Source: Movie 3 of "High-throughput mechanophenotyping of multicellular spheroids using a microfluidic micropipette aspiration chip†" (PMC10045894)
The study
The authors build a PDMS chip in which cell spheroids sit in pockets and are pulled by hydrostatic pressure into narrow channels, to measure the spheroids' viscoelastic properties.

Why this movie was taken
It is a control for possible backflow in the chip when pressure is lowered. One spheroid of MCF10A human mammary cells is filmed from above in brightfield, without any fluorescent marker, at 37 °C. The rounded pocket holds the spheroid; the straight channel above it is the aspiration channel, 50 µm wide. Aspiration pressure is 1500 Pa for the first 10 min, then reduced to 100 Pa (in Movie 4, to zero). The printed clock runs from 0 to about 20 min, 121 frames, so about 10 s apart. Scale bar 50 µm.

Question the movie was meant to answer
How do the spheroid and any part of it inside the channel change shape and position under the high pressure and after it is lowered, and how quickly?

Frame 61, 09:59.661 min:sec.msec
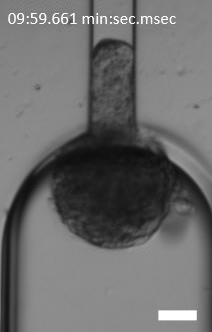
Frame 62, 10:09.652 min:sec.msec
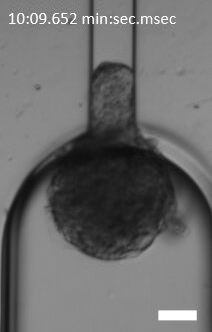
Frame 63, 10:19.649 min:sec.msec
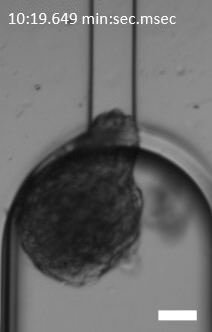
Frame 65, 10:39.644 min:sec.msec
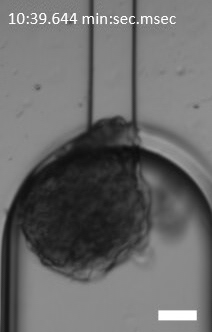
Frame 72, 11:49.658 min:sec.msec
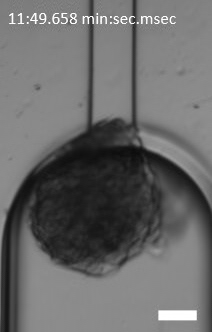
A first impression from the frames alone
Recovery on unloading is far larger than the fast initial entry, so slow creep seems largely recoverable. Frames: the tongue enters about 55 µm in the first 10 s, then creeps to about 125 µm over 10 min without a plateau. After the scheduled pressure drop it loses about 105 µm within 40 s. Established: in a simple elastic-plus-viscous reading of aspiration, only the fast jump should recoil quickly, and plateau-free creep counts as irreversible flow. Inference: either creep strain stays stored in junctions and cortices of the body, or surface tension and active contraction expel tissue that had flowed, or the whole spheroid was moved out. The rear also backs away in the fast phase, so whole-body motion inflates the number. However, the tip retreats about twice as far as the rear, and the rear later moves toward the mouth while the tip still retreats. A viscosity fitted from creep alone could mislead here.

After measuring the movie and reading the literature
Released spheroid recovers much more than its first jump
When suction is released, the tongue that a cell spheroid pushed into a narrow channel shrinks by more than its first quick entry in 10 of 10 spheroids, so part of the slow creep springs back, but the movies cannot say how much of the creep was stored elastically and how much was pushed out or rounded up afterwards.

A spheroid sucked into a channel enters with a quick jump and then creeps. The first reader saw that on release this MCF10A spheroid gives back far more than its jump, and proposed that creep is largely stored.

The observation holds. The tongue is about 56 µm at 10 s and 127 µm at 10 min, and loses 105 µm within 40 s of the pressure drop. The stage does not drift. The rear backs off 50 µm while the tip retreats 96 µm in the first 20 s, so the tip overstates recoil; end-to-end shortening is 60 µm in 40 s. All 10 unloaded spheroids in three movies recover more than their first-10-s entry, by 1.2 to 2.2 times.

Texture shows that tongue tissue well inside the channel slides as a plug, in creep and in the first 10 s of release, while the body moves less. Deformation is concentrated near the mouth; storage there is an inference.

The reader's premise that only the jump should recoil is too strict. The paper's elastic length is the intercept of late creep, which includes retarded elasticity. Recovery is 0.86 to 1.08 of that intercept in 8 of 10 spheroids, 1.26 in one NIH3T3 pocket and 1.38 in the main spheroid. But this agreement is one of average size only. What remains does not follow the fitted viscous part (rho -0.08), and a constant recovered fraction predicts recovery better than the fit does. I therefore cannot claim that the model explains release.

The main spheroid also backed out: a channel-wide neck stands inside the pocket at frame 63 and fills over minutes. This explains part of the fast retreat. It does not explain the final excess, since the final rear-to-tip ratio, 0.30, equals that during creep, and excess does not track this ratio across spheroids. Rounding outside the channel or extra stored strain remain open.

The reader's caution about viscosity gains support. Fits to 300 s, the paper's usual duration, overshoot the 600 s length in 10 of 10 spheroids, and recovery is at or above the elastic length from that window in 9 of 10. Wall friction or finite size could also slow creep, so the cause is untested.

The paper already reports fast, mainly elastic retraction and slight backward motion. None of its opened figures plots release on the chip; Fig S4 shows creep only, Fig S5 a small glass-pipette retraction. The 10 s interval, hand-set pressure, uncertain mouth position and two MCF10A spheroids limit all this.

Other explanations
1. A material share of what the fit calls viscous flow is really stored, so viscosity is misjudged. FOR: 300-s fits overshoot the 600-s length in 10 of 10; with that window recovery is at or above the fitted elastic part in 9 of 10 (against: Movie 2 pocket 8, 62 against 70 µm; pocket 4 equal within 0.2 µm); residual does not follow fitted viscous length; main keeps 15 of 46 µm. AGAINST: with the full 600-s fit 8 of 10 lie within 0.86-1.08; slowing creep could also be wall friction or a shrinking reservoir; absolute ratios depend on mouth position. About 0.4.
2. Backflow pushes the spheroid out. FOR: the whole body moves. AGAINST: legend and text state 100 Pa still pulling forward; the rear later drifts back to the mouth. No free tracer; the blurred debris is not usable. Pressure was set by hand with a vial, so a transient cannot be excluded. About 0.1.
3. Surface tension or active contraction expels flowed tissue. FOR: slow rounding after exit; near-constant residual regardless of fit. AGAINST for the fast phase: authors' critical pressure is 50-150 Pa (HEK, glass) and glass tongues retract only about 12 of 75 µm in 300 s, read by eye. No inhibitor test exists. About 0.15 fast phase, likelier for the slow phase.
4. Drift, focus or splice artefact: drift zero, clock continuous; only frame 1 is defocused. Below 0.03.
5. Movies 3 and 4 swapped: file order fits main = Movie 3; a swap changes only the residual pressure.

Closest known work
PMC10045894 (opened; source, nearest): same movies; states fast mainly elastic retraction and slight backward motion. Left as new: the numbers (10 of 10 recover more than the first entry), the plug motion, the poor per-spheroid prediction by the fit, and the window dependence.
PMC11949850 (opened, passages): ovarian cancer spheroids leaving a constriction; solid ones recover shape slowly and incompletely, lumen-bearing ones fast. Same elastic-versus-plastic question; different cells, flow-through geometry, no creep fit.
PMC12312570 (opened, passages): T-cell aggregates stretched between pipettes, elastic then plastic; no creep recovery.
Guevorkian et al. 2010 PRL, cited in the supplement, not opened: the glass-pipette creep and retraction method.
Seven searches gave no other paper comparing creep and recoil of spheroids on a chip; they cover open-access titles and abstracts only.

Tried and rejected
My first version said nine of ten spheroids matched the fitted elastic part; the right count is 8 of 10, and the match is not predictive per spheroid. Dislodgement as cause of the main spheroid's final excess: not supported (rear/tip 0.30; rho 0.08). Texture tracking 62→63 is incoherent because the body turns. Matches near the mouth lock onto fixed wall shading and were not used. Frame 1 as unloaded length: out of focus. First Movie 2 tip detector failed in pockets 3-5, replaced. Power-law fits: as good or better for main, degenerate for Movie 4. Right-edge script failed once, rerun. Tests that cannot be run here: varied hold times, myosin inhibition, co-loaded beads, faster imaging of the first 20 s.

